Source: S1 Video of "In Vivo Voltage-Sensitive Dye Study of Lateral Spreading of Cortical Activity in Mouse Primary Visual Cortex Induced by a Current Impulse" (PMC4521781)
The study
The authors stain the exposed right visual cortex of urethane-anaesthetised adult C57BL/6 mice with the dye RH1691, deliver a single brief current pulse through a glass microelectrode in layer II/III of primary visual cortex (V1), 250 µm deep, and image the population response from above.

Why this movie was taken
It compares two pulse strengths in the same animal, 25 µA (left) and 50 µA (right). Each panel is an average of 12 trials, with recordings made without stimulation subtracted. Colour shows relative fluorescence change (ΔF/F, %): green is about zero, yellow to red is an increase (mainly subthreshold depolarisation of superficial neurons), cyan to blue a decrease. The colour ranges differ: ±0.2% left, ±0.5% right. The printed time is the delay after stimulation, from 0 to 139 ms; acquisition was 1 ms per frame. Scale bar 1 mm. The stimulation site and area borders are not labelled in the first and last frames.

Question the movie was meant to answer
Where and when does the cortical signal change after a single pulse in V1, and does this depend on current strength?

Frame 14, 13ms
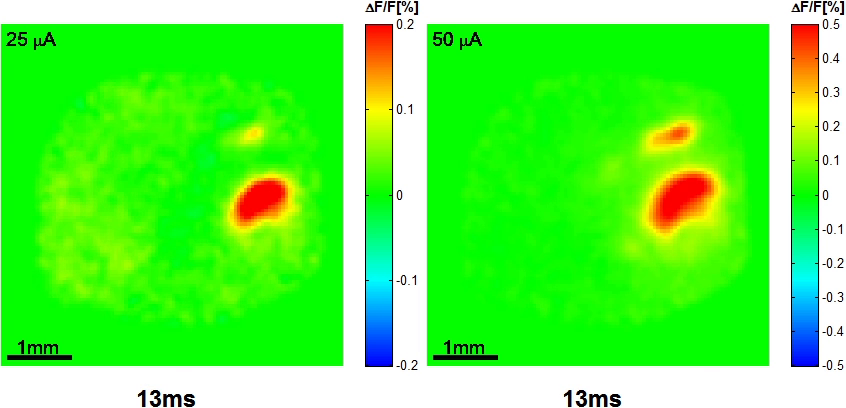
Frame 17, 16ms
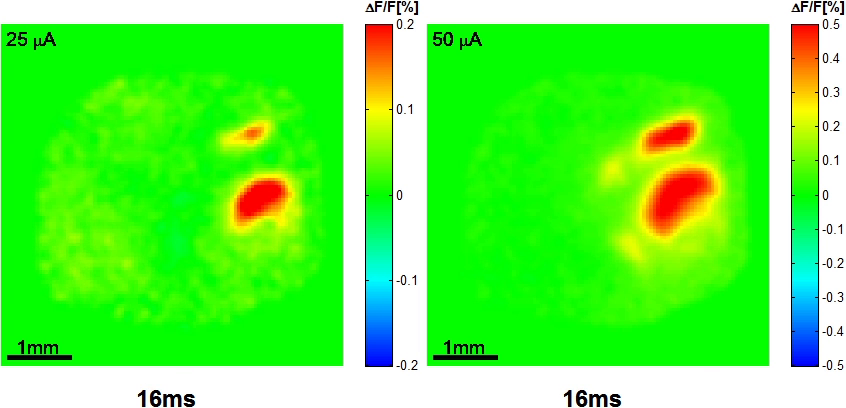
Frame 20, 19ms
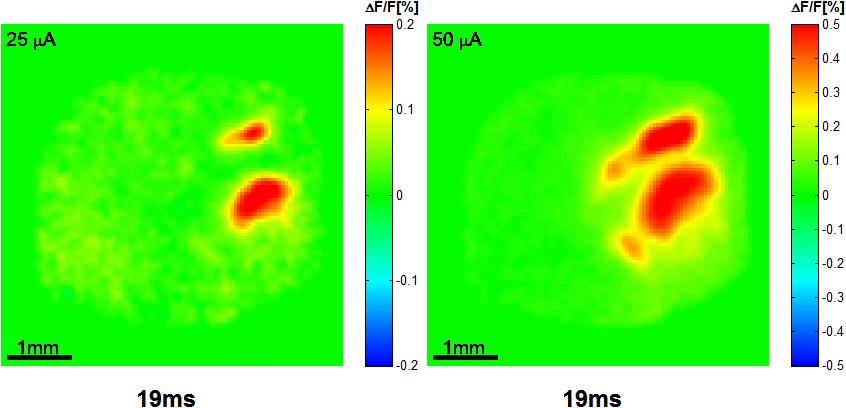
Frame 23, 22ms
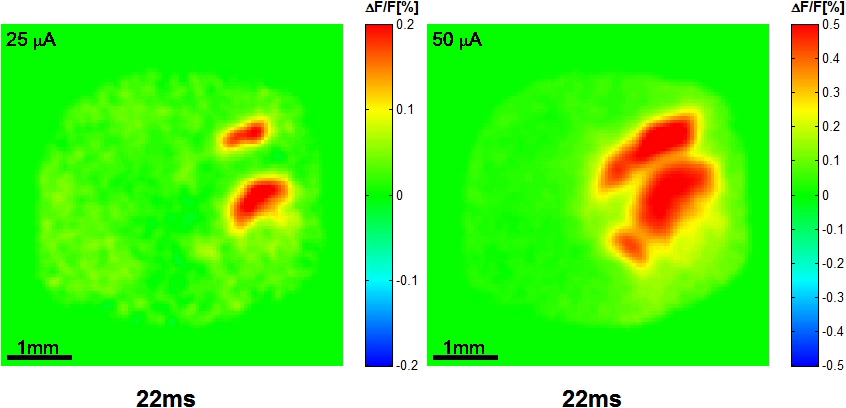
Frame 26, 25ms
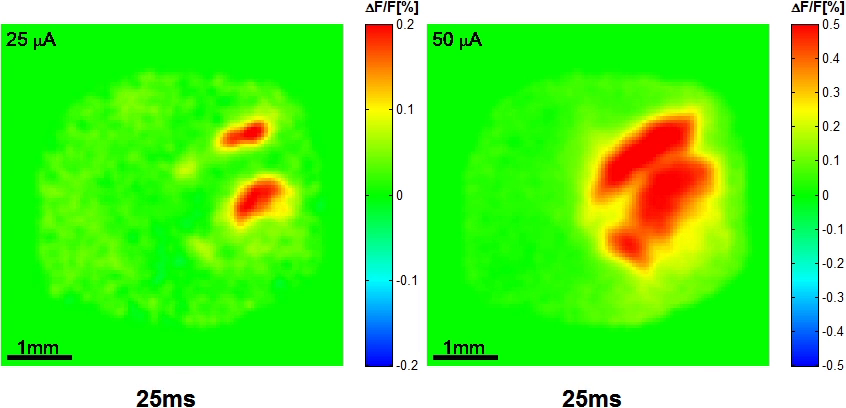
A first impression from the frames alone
Remote targets show current-dependent gain that differs from the core. The core and second focus differ about 2.3- to 2.4-fold between currents, but the two weaker targets differ about six- to ninefold from 19 to 28 ms. With 50 µA the tissue between foci also fills in, which does not happen with 25 µA. Simple scaling of one response pattern cannot give this. Inference: the stronger pulse may recruit extra projection axons with a higher threshold, or push recurrent circuits in the targets past a threshold. The second focus scales like the core, so the nonlinearity seems specific to certain pathways.

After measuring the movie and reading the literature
Stronger pulse fills cortex; weak targets gain most
In one mouse, doubling the current pulse roughly doubled the signal at the stimulated spot of visual cortex but raised two faint distant spots about four- to sevenfold; later much of the tissue between the spots rose as steeply, so most of the effect looks like activity flooding the region, although the two spots did start rising first.

Three things first. The current comparison exists in one animal, and neither other movie repeats it. The tests that would settle the mechanism (finer current steps, single trials, block of recurrence) cannot be run here. And one test I could add went partly against my reading.

A pulse in mouse V1 lights the stimulated spot, then a strong lateral focus in V2, then two weaker foci further forward. The first reader saw that doubling the current raised the weak foci much more than the core and second focus, and suggested pathway-specific thresholds.

The basic fact holds for 2 of 2 weak foci. After baseline subtraction and with nothing clipped (32-37 ms), they rise 4.7-fold [3.7-6.5] and 4.4-fold [3.5-6.1], against 1.9 [1.7-2.2] for the core. One pattern multiplied by a constant cannot give this.

The comparison group was misread. For much of the early response the core is pinned at both colour ceilings, which alone give 2.5. When first unclipped, at 10-14 ms, the second focus gains 3.5-fold [2.8-4.7], not twofold; the authors' unclipped profiles agree.

Is the gain special to the weak foci? Later, no. At 32-37 ms, 68/68 other measurable discs exceed 2.3, and 44/68 equal or exceed the anterolateral focus, 47/68 the anteromedial one. At 50 µA, foci and gaps reach similar levels and fall together. Earlier, the answer differs: at 13-17 ms, 0/46 other discs match the anterolateral focus and 7/46 the anteromedial. Most still exceed the core (41/46). The discs near the core may be diluted by its halo, and in the unclipped 10-14 ms window neither weak focus is separable from the second focus (probabilities 0.80 and 0.69).

The simplest reading is that the strong pulse starts a self-sustaining response, appearing first at connected foci, then filling the tissue between, lifting places barely active at 25 µA to a common level. The order, the common level and the late gain are seen. Regeneration, axon recruitment and local recurrence are untested.

The source paper displays this recording in Fig 3, including the weak foci and unclipped plots at both currents, describes fusion with the stronger pulse only, and proposes a regenerative wave. Fig 4 extends current-dependent spread in V1 to eight mice; S2 Fig shows 50 µA only. The nearest other paper opened, PMC4751260, used 50 µA only. What is left is a number for two weak foci and an early, uncertain excess at one of them.

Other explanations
1. Extra higher-threshold projection axons, or a steeper input to F3/F4 (first reader). FOR: no non-focus disc reaches F3's ratio before fusion (0/46 at 13-17 ms), and 7/46 reach F4's; F3 local contrast ratio 7.3 at 16-18 ms. AGAINST: F2 is also well above the core and, when unclipped at 10-14 ms, is not separable from F3 or F4 (probabilities 0.80, 0.69); F4's local contrast ratio 3.2-4.1 is near F2's early 2.9-3.4; later, non-focus tissue matches. The disc comparison may also favour foci, because early discs lie in the halo of the core. About 15% as the main cause; could contribute early.

2. Recurrent threshold inside each V2 target (first reader). Fits early rise at foci before fusion; cannot be separated from wider spread here. Counted within the 70%, since both are regenerative threshold effects.

3. Display clipping alone. AGAINST: target/core difference survives in unclipped frames, 32-49 ms. About 5%.

4. Baseline drift or noise at 25 µA. It does inflate raw ratios: the panel starts at -0.01 to -0.03%, and at 19-25 ms raw values of 7-10 fall to about 5.8-7.8. Lower limits still clear the core's upper limit. About 3%.

5. All-or-none targets responding in only some 25 µA trials. Untestable from averages of 12; same threshold idea seen differently. About 7%.

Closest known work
- PMC4521781 (source, opened): nearest. Same recording; current-dependent spread and fusion, unclipped V2L and V2A profiles at both currents. Left as new: only the numerical gain at the two weak foci and its early excess over other tissue, in one animal.
- PMC4751260 (opened passages, same group 2016): extrastriate responses to V1 pulses, 50 µA only. Tetrodotoxin at B/LM cut B/LM to 17% and also C/AL to 47% and F to 69%, V1 not significantly changed; so extrastriate responses are partly interdependent. No current series in the passages read.
- PMC12833007 (opened passages): mouse V1 slice; nonlinear facilitation no longer significant under synaptic block; variable is interphase delay, no V2.
- PMC8206208 (opened passages): rat V1 optogenetics with ultrasound; activated V1 volume grows unevenly with light; no V2 target gain in the passages read.
- PMC10135083 (opened passages): monkey motor cortex; spike probability falls and latency rises with distance.
Searches showed no title on target-specific current gain from mouse V1.

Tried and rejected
- Core/F2 ratio from 7-28 ms: rejected, partly or wholly on the colour ceilings.
- Raw ratios without baseline subtraction: rejected, early values explode or change sign.
- F3/F4 ratios before 10 ms: noise exceeds signal.
- Local disc-minus-annulus contrast: only partly useful, fusion drives its ratio below 1 by 32 ms.
- My own first claim that gaps are as nonlinear as the weak foci at all times: narrowed, true from about 19 ms on, not at 10-17 ms.
- S2 and S3 movies as current controls: only one current.

